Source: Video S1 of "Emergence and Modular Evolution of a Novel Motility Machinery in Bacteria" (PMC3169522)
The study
The authors work on gliding, the movement of the rod-shaped bacterium Myxococcus xanthus over solid surfaces. They pick candidate genes by comparing genomes, delete them one by one, and examine movement at colony edges and in single cells. Myxococcus can also move by a second system, twitching, which uses pili; deleting pilA removes it so that gliding can be tested alone.

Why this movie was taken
It belongs to the single-cell motility tests of the deletion mutants. The cells lack gltH, a candidate gene predicted to encode an outer-membrane protein. The caption says only gltH mutant; the text cites the movie for the gltH pilA double mutant, so the cells probably lack pili too, but this is not certain. Single panel, time-lapse in transmitted light, no fluorescent marker; the cells are the dark rods on a grey background. 128 frames, about 83 distinct. Frame interval, total duration and scale are not given, and no clock or scale bar is visible in the first and last frames.

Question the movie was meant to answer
How do individual cells lacking gltH behave on a surface over time, and do they change position?

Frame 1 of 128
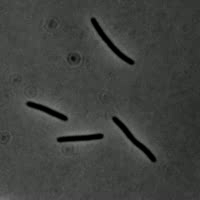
Each of these four Myxococcus xanthus cells is a flexible, Gram-negative rod that normally glides along its long axis without flagella, periodically reversing by exchanging its leading and lagging poles. In work on wild-type cells, a proton-driven motor in the inner membrane (AglRQS) is coupled through Glt proteins across the periplasm to the outer membrane and surface. Motor complexes assemble near the leading pole and, when they stick to the substrate, stay fixed in place while the cell body advances past them. These cells lack GltH, predicted to sit in the outer membrane, so the film asks whether thrust can still reach the surface without it. If pilA is also deleted, as is probable, pilus retraction cannot pull the cells, and any sustained travel would point to remaining gliding.

At the start the cells look intact: they are evenly phase-dense with smooth outlines, and the gentle arc of one and slight mid-cell bend of another fit a flexible envelope. All lie flat and apart, so no neighbour is touching or pushing them. The two shorter cells may be earlier in the cell cycle, but no cell shows a clear division constriction. One frame cannot reveal movement or which pole leads; these positions are the baseline.

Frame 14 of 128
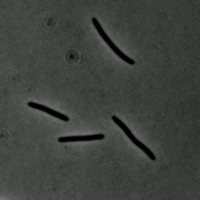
The cells make no gliding run: each stays near its starting place, in nearly the same orientation, with its arc or bend preserved. All four share a small drift, which accounts for nearly all the displacement of the arced cell and the two shorter cells. The slightly bent cell is the exception. It holds its place at first, then late in the interval slips back along its long axis toward the shorter cells, by about 3% of its length relative to the surface they share, without moving sideways.

A slip confined to the cell's axis could be brief thrust from a few weakly coupled motor complexes, or a rod yielding in its easiest direction as an adhesion relaxes. It is too small to count as travel. The steady outlines show no sign of lysis, and the cells probably lie adhered along much of their length. So far this fits a motor whose force seldom reaches the substrate without GltH. However, wild-type cells also pause, and without a frame interval the slip cannot be converted to speed, so loss of gliding is not yet shown.

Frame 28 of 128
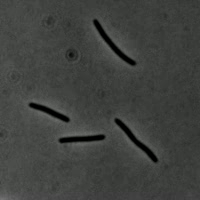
The bent cell changes direction and slides lengthwise away from the shorter cells by almost 5% of its length, mostly in the first half of the interval, then gives back about 1%. No cell begins a gliding run. The other three shift together by about half as much in a similar direction, which is best read as drift of the surface or stage; once that is removed they move by only about 1% of a length. The bent cell's slide therefore does little more than cancel its earlier slip.

Its bend moves with both poles, so the whole body slides rather than flexing. Because the movement lies along the cell's axis, weak thrust from poorly coupled motor complexes is possible, and the change of direction could reflect a polarity reversal. Elastic relaxation or local slippage on the surface would look much the same. Such back-and-forth movement with little net travel is in keeping with, though does not prove, a need for GltH in productive gliding.

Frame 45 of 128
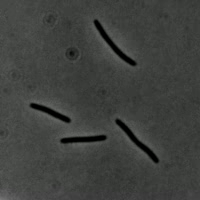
The bent cell now shuttles repeatedly along its axis without gliding. It slips toward the shorter cells, slides out by about 3–4% of its length, returns by as much, and starts outward again, ending almost where the interval began. Its angle and bend hold throughout. The other three mostly share a slight drift; out-of-focus particles move differently, so they are a poor reference for it. The short, nearly straight cell also makes one axial step of about 2% of its length, toward the bent cell.

Repeated turning within the same narrow range weakens my earlier suggestion of a polarity reversal and points to a rod confined by its attachments. Adhesions that give way and recoil could do this, as could motor complexes that pull briefly in alternating directions and lose their grip. In other work, cells lacking AgmT, whose motors cannot anchor to the cell wall, still creep slowly with frequent pauses and reversals [PMC11444678], so faulty coupling need not abolish all movement. Here force, whatever its source, is not accumulating into travel, as expected if GltH is needed for productive grip, although a long pause remains possible.

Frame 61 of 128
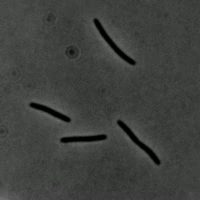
The bent cell makes its largest single stroke so far, but still no gliding run. It first advances slightly, returns about 3–4% of its length toward the shorter cells, and then, late in the interval, slides outward by about 5%. Because of the return, it ends only about 3–4% farther out than it began. The other three shift together by 1–2% of a cell length, in a different direction, so shared drift cannot explain the stroke.

The bend moves with both poles, so the whole body slips along its axis rather than stretching. This is the same shuttling as before, with an outward stroke that passes the earlier turning points. Some motor complexes may still transmit weak force without GltH; a loosely attached rod carried by a thin liquid film, or recoiling as an adhesion yields, could do the same. The other cells show no convincing axial travel, so efficient coupling of motor to surface still appears to be missing, though pausing is not excluded.

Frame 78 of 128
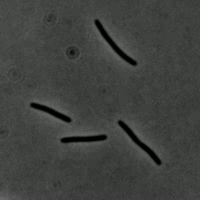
The bent cell's shuttling pauses, and none of the four cells glides. All four, and the clearest out-of-focus particle, shift in the same general direction by only about 1–2% of a cell length, so most of this is shared drift. Relative to it, the bent cell stays within about 1% of the outward place it has just reached. The short, nearly straight cell slips about 1.5% of its length away from the bent cell, holds, and recovers roughly half of it; the arced cell keeps an excess of about 1% along its axis. Neither is enough to call propulsion.

The bent cell neither continues outward nor springs back. A fresh adhesion may be holding it, or an intermittent motor grip may have ceased. A working gliding machinery keeps renewing its grip as complexes move rearward relative to the cell body, so thrust continues; here no such sequence follows even the largest stroke. That supports poor coupling to the surface without GltH, though the film shows only the missing travel, not whether the motors assemble or run.

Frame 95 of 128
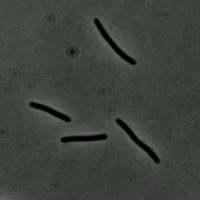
The bent cell resumes shuttling, and again no gliding run follows. After its pause it slips back toward the shorter cells by about 5% of its length, undoing nearly all of its last outward stroke. It then moves out by about 3%, back by about 2%, and outward again, so its net return over the interval is only 2–3%. Its bend and both poles move together. Relative to the shared drift, the other cells move by no more than about 1–2% of their lengths.

The outward place was thus a temporary stop, not a lasting new attachment. The cell keeps to a narrow range, as a rod held by a compliant adhesion might, pulled back when a weak grip fails. Motor complexes pushing briefly in alternating directions could look similar, as could passive movement in the liquid film. In each case displacement is cancelled rather than accumulated, which strengthens the view that sustained force transfer to the surface is missing without GltH.

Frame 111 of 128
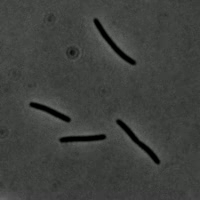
The short, nearly straight cell makes the largest net movement of the interval, but it does not begin a gliding run. It slips lengthwise away from the bent cell by about 2% of its length, in two small steps separated by a pause. The bent cell keeps shuttling in smaller strokes of 1–2% and ends about 1% farther out. The arced cell and the other short cell end within about 0.5% of where they began, so shared drift does not explain these slips.

The bent cell is therefore the loosest, but not the only one that can yield along its axis; the short cell's slip resembles its own earlier steps. Movement along the axis fits weak, briefly engaged motor complexes. It does not require them, because a rod adhered along its length may yield most easily in that direction when an adhesion relaxes or the liquid film shifts. What is missing is repetition of such steps in one direction into travel, which remains consistent with poor force transfer to the surface without GltH.

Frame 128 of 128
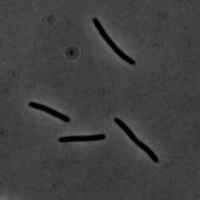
The bent cell shuttles along its axis again without gliding. It slips back toward the shorter cells, recovers most of that distance, then slips back once more, ending about 2–3% of its length nearer them with its bend intact. The other three shift together by 1–2% of a cell length, so that part is drift. Relative to it, the short, nearly straight cell stays close to where its last slip left it.

Models built on observed wild-type cells have polarity switch about every 12 minutes [PMC10803039], which at speeds near 2 µm/min separates runs of several cell lengths. Reversals this small look more like a rod wavering on yielding adhesions, though brief, poorly gripping motor thrusts remain possible. Throughout the film the bent cell ranges over less than 8% of its length and ends within about 1% of its first place; the other cells range less, and all remain intact. This supports a need for GltH to turn motor activity into travel, but the movie alone cannot show whether motor assembly, motor activity or surface coupling fails. Without a frame interval or parental control, a long pause also cannot be fully excluded.

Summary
In wild-type Myxococcus, other work shows that AglRQS uses the proton gradient to generate thrust, Glt proteins carry it across the envelope, and complexes gripping the substrate let the cell advance past them. These cells lack GltH, predicted to sit in the outer membrane. No clock is given, so times are frame numbers.

From frame 1 to 128, four separate, intact cells keep their orientation and shape and never begin a gliding run. Much of their motion is shared drift. Relative to it, the bent cell shuttles lengthwise throughout: out by about 5% of its length around frames 16–24, back and forth by 3–4% until frame 55, out by 5% to frame 60, a pause until frame 78, back by 5% to frame 84, then smaller strokes to the end. It covers less than 8% of its length from one extreme to the other. A short cell makes smaller slips of about 2%. These movements cancel: by frame 128 each cell lies within about 1–2% of its length from its first place. The behaviour fits motor force failing to become travel, but motor assembly and activity are not visible.

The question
Over the filmed period, these gltH mutant cells stay essentially where they began. Comparing frames 1 and 128 shows all four in the same arrangement, with a small shared shift. The strokes of frames 16–24, 55–60 and 78–84 are the largest independent movements, and none becomes a run. The movie therefore clearly shows no sustained gliding in these four cells. It only partly answers whether GltH is required: there is no parental or complemented control, the frame interval and duration are unknown, and only four cells are seen, so a long pause remains possible. If pilA is also deleted, absent twitching is expected.

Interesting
First, the bent cell shuttles along its axis without net travel, and hardly moves sideways. This could be residual motor thrust or passive slipping on yielding adhesions. Cells lacking AgmT, whose motors cannot anchor to the cell wall, creep slowly with frequent pauses and reversals [PMC11444678], so a coupling defect can leave some motion. I am confident the movement is real and unsure of its cause. Tracking at high resolution with a proton-gradient inhibitor, or in a gltH aglQ mutant, would test whether it needs the motor.

Second, the arc and bend persist throughout. The cells could be adhered along much of their length, or the wall itself could be curved. The bend travels with the shuttling cell, which favours a curved body over a shape pinned by fixed attachments, at least there. Persistence is clear, but the cause is a guess. Interference reflection microscopy, or lifting cells into medium, would separate the two.

Third, the cells show no obvious elongation or new constriction. Probably the movie is short relative to the several-hour division cycle, although slow growth would look the same. I am fairly sure of the observation, not of its meaning. Longer filming with known intervals, beside parental cells and with a membrane-potential dye, would test growth and energization.

